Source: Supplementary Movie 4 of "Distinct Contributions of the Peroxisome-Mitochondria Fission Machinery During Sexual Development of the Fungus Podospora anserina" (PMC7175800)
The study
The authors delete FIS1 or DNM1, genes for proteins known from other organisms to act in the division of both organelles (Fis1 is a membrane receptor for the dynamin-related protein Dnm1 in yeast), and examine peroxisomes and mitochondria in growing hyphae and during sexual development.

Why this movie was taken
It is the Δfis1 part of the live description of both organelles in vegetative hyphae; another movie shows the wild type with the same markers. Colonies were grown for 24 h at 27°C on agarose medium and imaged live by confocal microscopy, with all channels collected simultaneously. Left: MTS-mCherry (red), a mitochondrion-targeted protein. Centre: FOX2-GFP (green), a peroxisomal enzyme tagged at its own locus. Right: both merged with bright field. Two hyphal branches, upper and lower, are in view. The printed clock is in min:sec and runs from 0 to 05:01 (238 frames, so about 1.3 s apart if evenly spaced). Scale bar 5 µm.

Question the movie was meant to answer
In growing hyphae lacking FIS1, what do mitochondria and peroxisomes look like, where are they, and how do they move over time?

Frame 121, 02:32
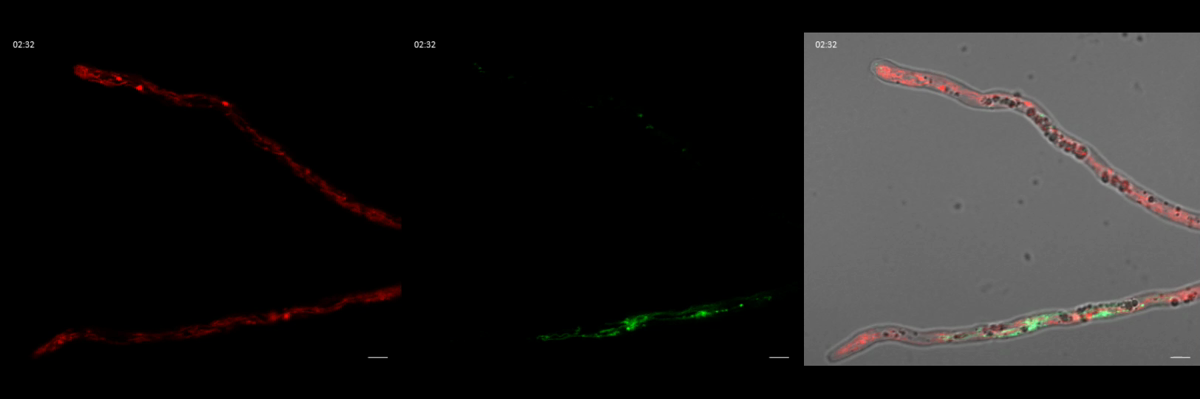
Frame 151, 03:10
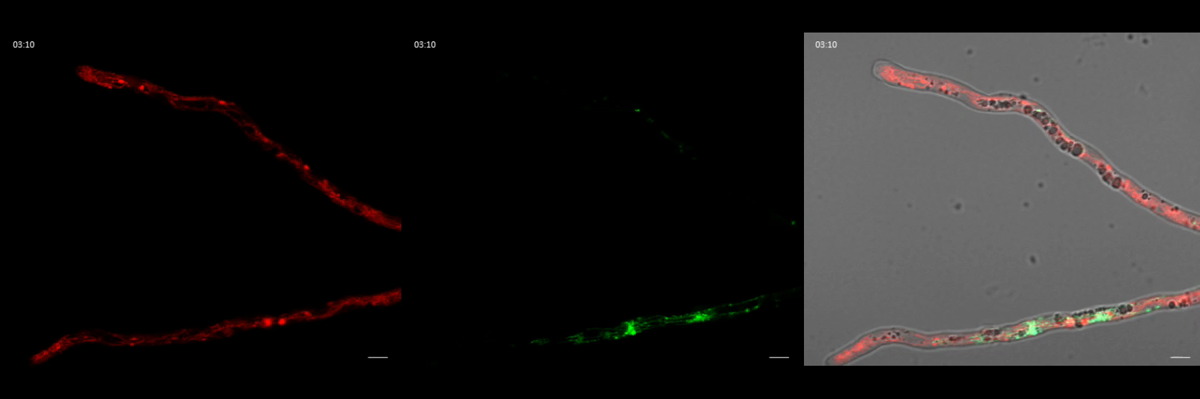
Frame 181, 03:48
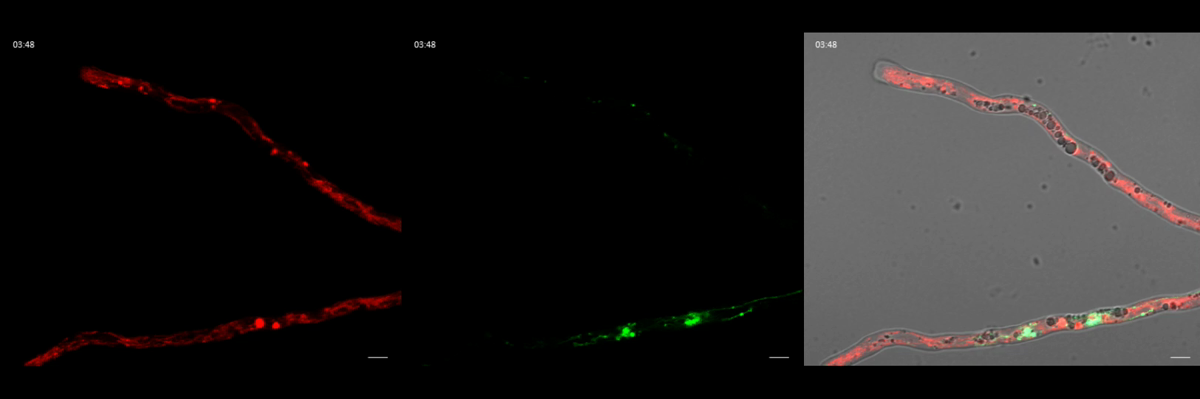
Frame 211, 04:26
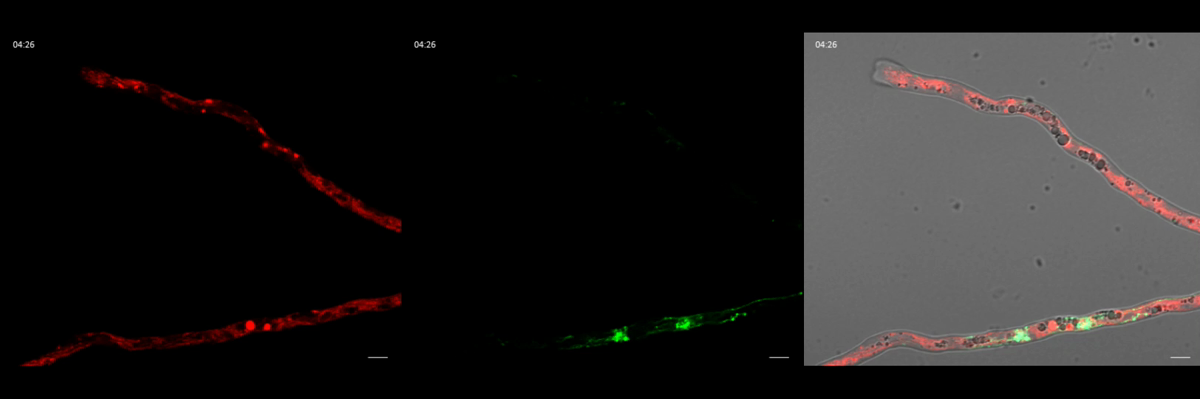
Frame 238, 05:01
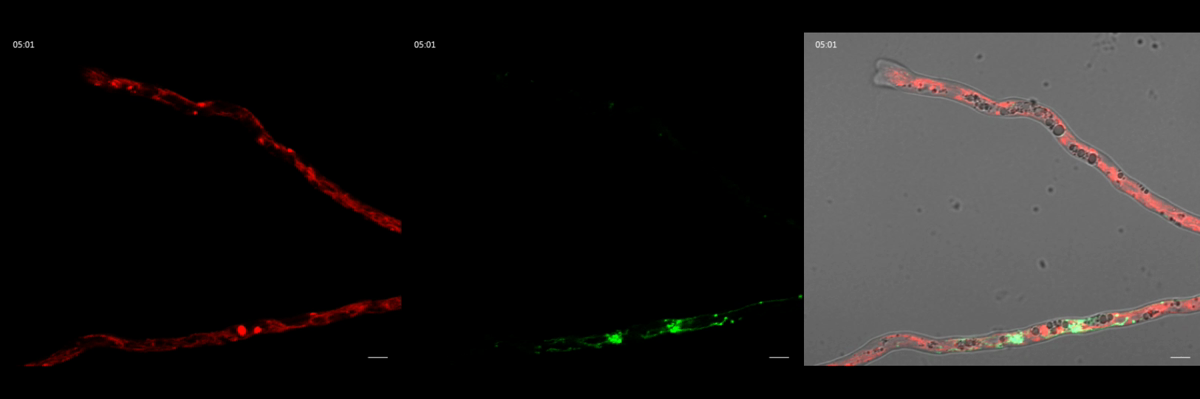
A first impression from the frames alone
The growing tip forks, after it slows, broadens and develops a mitochondria-poor cap. Seen: by 03:10 the apex is slowing and rounder, with a cap about 3 µm deep nearly free of MTS-mCherry. By 03:48 it is flat and the cap is nearly 4 µm deep. A dimple appears near 04:07, and by 05:01 there are two lobes and a deep notch, with the apex about 7 µm wide instead of 4 µm. The mitochondrial front almost stops while the wall edges forward. Known: in other filamentous fungi, apical branching often follows disturbance or duplication of the Spitzenkörper, with transient slowing. Inference: mitochondrial exclusion precedes the visible notch by about a minute, so it could be an early sign that the single growth centre is lost, or of a local actin or vesicle build-up that pushes organelles back. The background does not mention tip splitting. Normal branching, light stress and the mutation all remain possible.

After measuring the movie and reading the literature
A fungal growing tip broadens, then splits
In one filmed mutant fungal thread the growing tip slows, broadens and splits into two lobes while its mitochondria lag behind; one unsplit normal tip had a similar mitochondria-free zone, so that zone alone does not mark a coming split, and the cause is untested.

Limits first: this is one fork in one hypha, and its cause cannot be tested from these movies. Of five Δfis1 tips looked at, one forks; only two were in view essentially to the end. One wild-type tip with bright field did not fork in about 2.7 minutes.

The split itself is clear. In the main movie and its magnified copy the apex becomes blunt, then flat, then two-lobed. The specimen slides about 9-10 µm during the film, so I measured against specks in the medium. Corrected, the wall advances at roughly 2.7 µm/min in frames 41-120, 1.7 in 121-160 and 1.2 afterwards; by a second definition it is already a steady 1 µm/min from frame 130. Frontal width leaves its 4 µm baseline at about 02:05-02:20, earlier than the first reader noted, and reaches 7 µm. The rim is flat at frame 195 and dimpled at 200 (04:12); the notch deepens to 0.6-1.0 µm because the centre nearly stops while the lobes advance. Two growth sites replacing one would look like this, but no growth-centre marker was present.

The mitochondria do lag: their front slows to 0.4 µm/min, then retreats slightly, and the clear cap deepens from 2-3 to about 4.6 µm. A relative threshold agrees. The cap exceeds 3 µm about a minute before the notch, so the reader's cap-before-notch order holds. But broadening begins before that rise, and the cap was 2-3 µm deep before any broadening. One unforked wild-type tip had a cap of median 2.9 µm, range 2.3-4.1. Its larger values come mostly from late, faded frames and may be inflated, so the deepest Δfis1 caps may truly exceed normal. A shallow cap is thus not a specific sign of forking; whether the late deepening is remains open.

For light as cause, the equally illuminated lower tip stayed tapered until it left view. For the mutation, the other four Δfis1 tips showed no fork while visible. Both arguments are weak with these numbers.

In the passages and figures examined (Figs 1, 2, Suppl Fig 4) the paper does not mention the fork. The nearest paper opened describes broadening directly before tip splitting in wild-type Ashbya; tip splitting is known in actin and polarity mutants. In Podospora, apical branches are described about 41 µm behind the apex, so an apex split is a less usual form. What is left is one timed example with a mitochondrial detail.

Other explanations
1. Effect of FIS1 loss on apical dominance: about 18%. For: the only fork is in Δfis1; 1 of 2 fully followed Δfis1 tips. Against: 4 of 5 Δfis1 tips showed no fork while in view; wild-type sample is only 1 tip. Not testable here.
2. Light or imaging stress: about 15%. For: laser imaging throughout with progressive slowing. Against: the lower tip, equally illuminated, stayed tapered and advancing until it left view; one Video 8 tip filmed for the same 5 min, with a different label, did not fork. No dose test.
3. Mitochondrial exclusion as a specific early cause: about 5%. For: the cap deepens about a minute before the notch and finally exceeds the wild-type range. Against: a similar shallow cap in unforked wild type, and broadening begins earlier.
4. Focus or drift artefact: under 2% for the fork (bright field, about 40 frames, survives drift correction). Absolute cap depth may be off by about 0.5-1 µm, since two edge definitions differ by that much.

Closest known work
Nearest: PMC4149541 (opened): wild-type Ashbya tip-branching is dichotomous, with broadening directly before splitting and loss of actin polarity during the broadening. Same: broadening then two lobes. Differs: another fungus, high growth speed (above 80 µm/h), no mitochondria in the passages read. Left as new: one timed example in Podospora Δfis1 with the mitochondrial front stalling.
PMC10213032 (opened): apical branching in Podospora itself, with the branch about 41 µm behind the apex; here the apex itself splits.
PMC3722221 (opened): dichotomous branching in actin, actinin, formin, polarisome and racA/ramosa-1 mutants; same kind of event, other genes.
PMC12387980 (opened): Neurospora endocytic cap-to-collar shift linked to elongation rate; no fork.
PMC5133687 (opened): cites Reynaga-Peña 1997 on Spitzenkörper and apical branching; that paper was not opened.

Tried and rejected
The first edge detector failed on low-contrast early frames; replaced by a second tracker and a rim-gradient method. The automatic notch and early width metrics in a check were noisy and the notch metric was not used. Raw screen positions were rejected because the specimen drifts about 2 µm/min. 'Any deep cap means forking' was rejected by the one wild-type tip, with the caveat on its later frames. Two searches for mitochondria excluded before apical branching returned no matching title or abstract; this is not proof of absence.

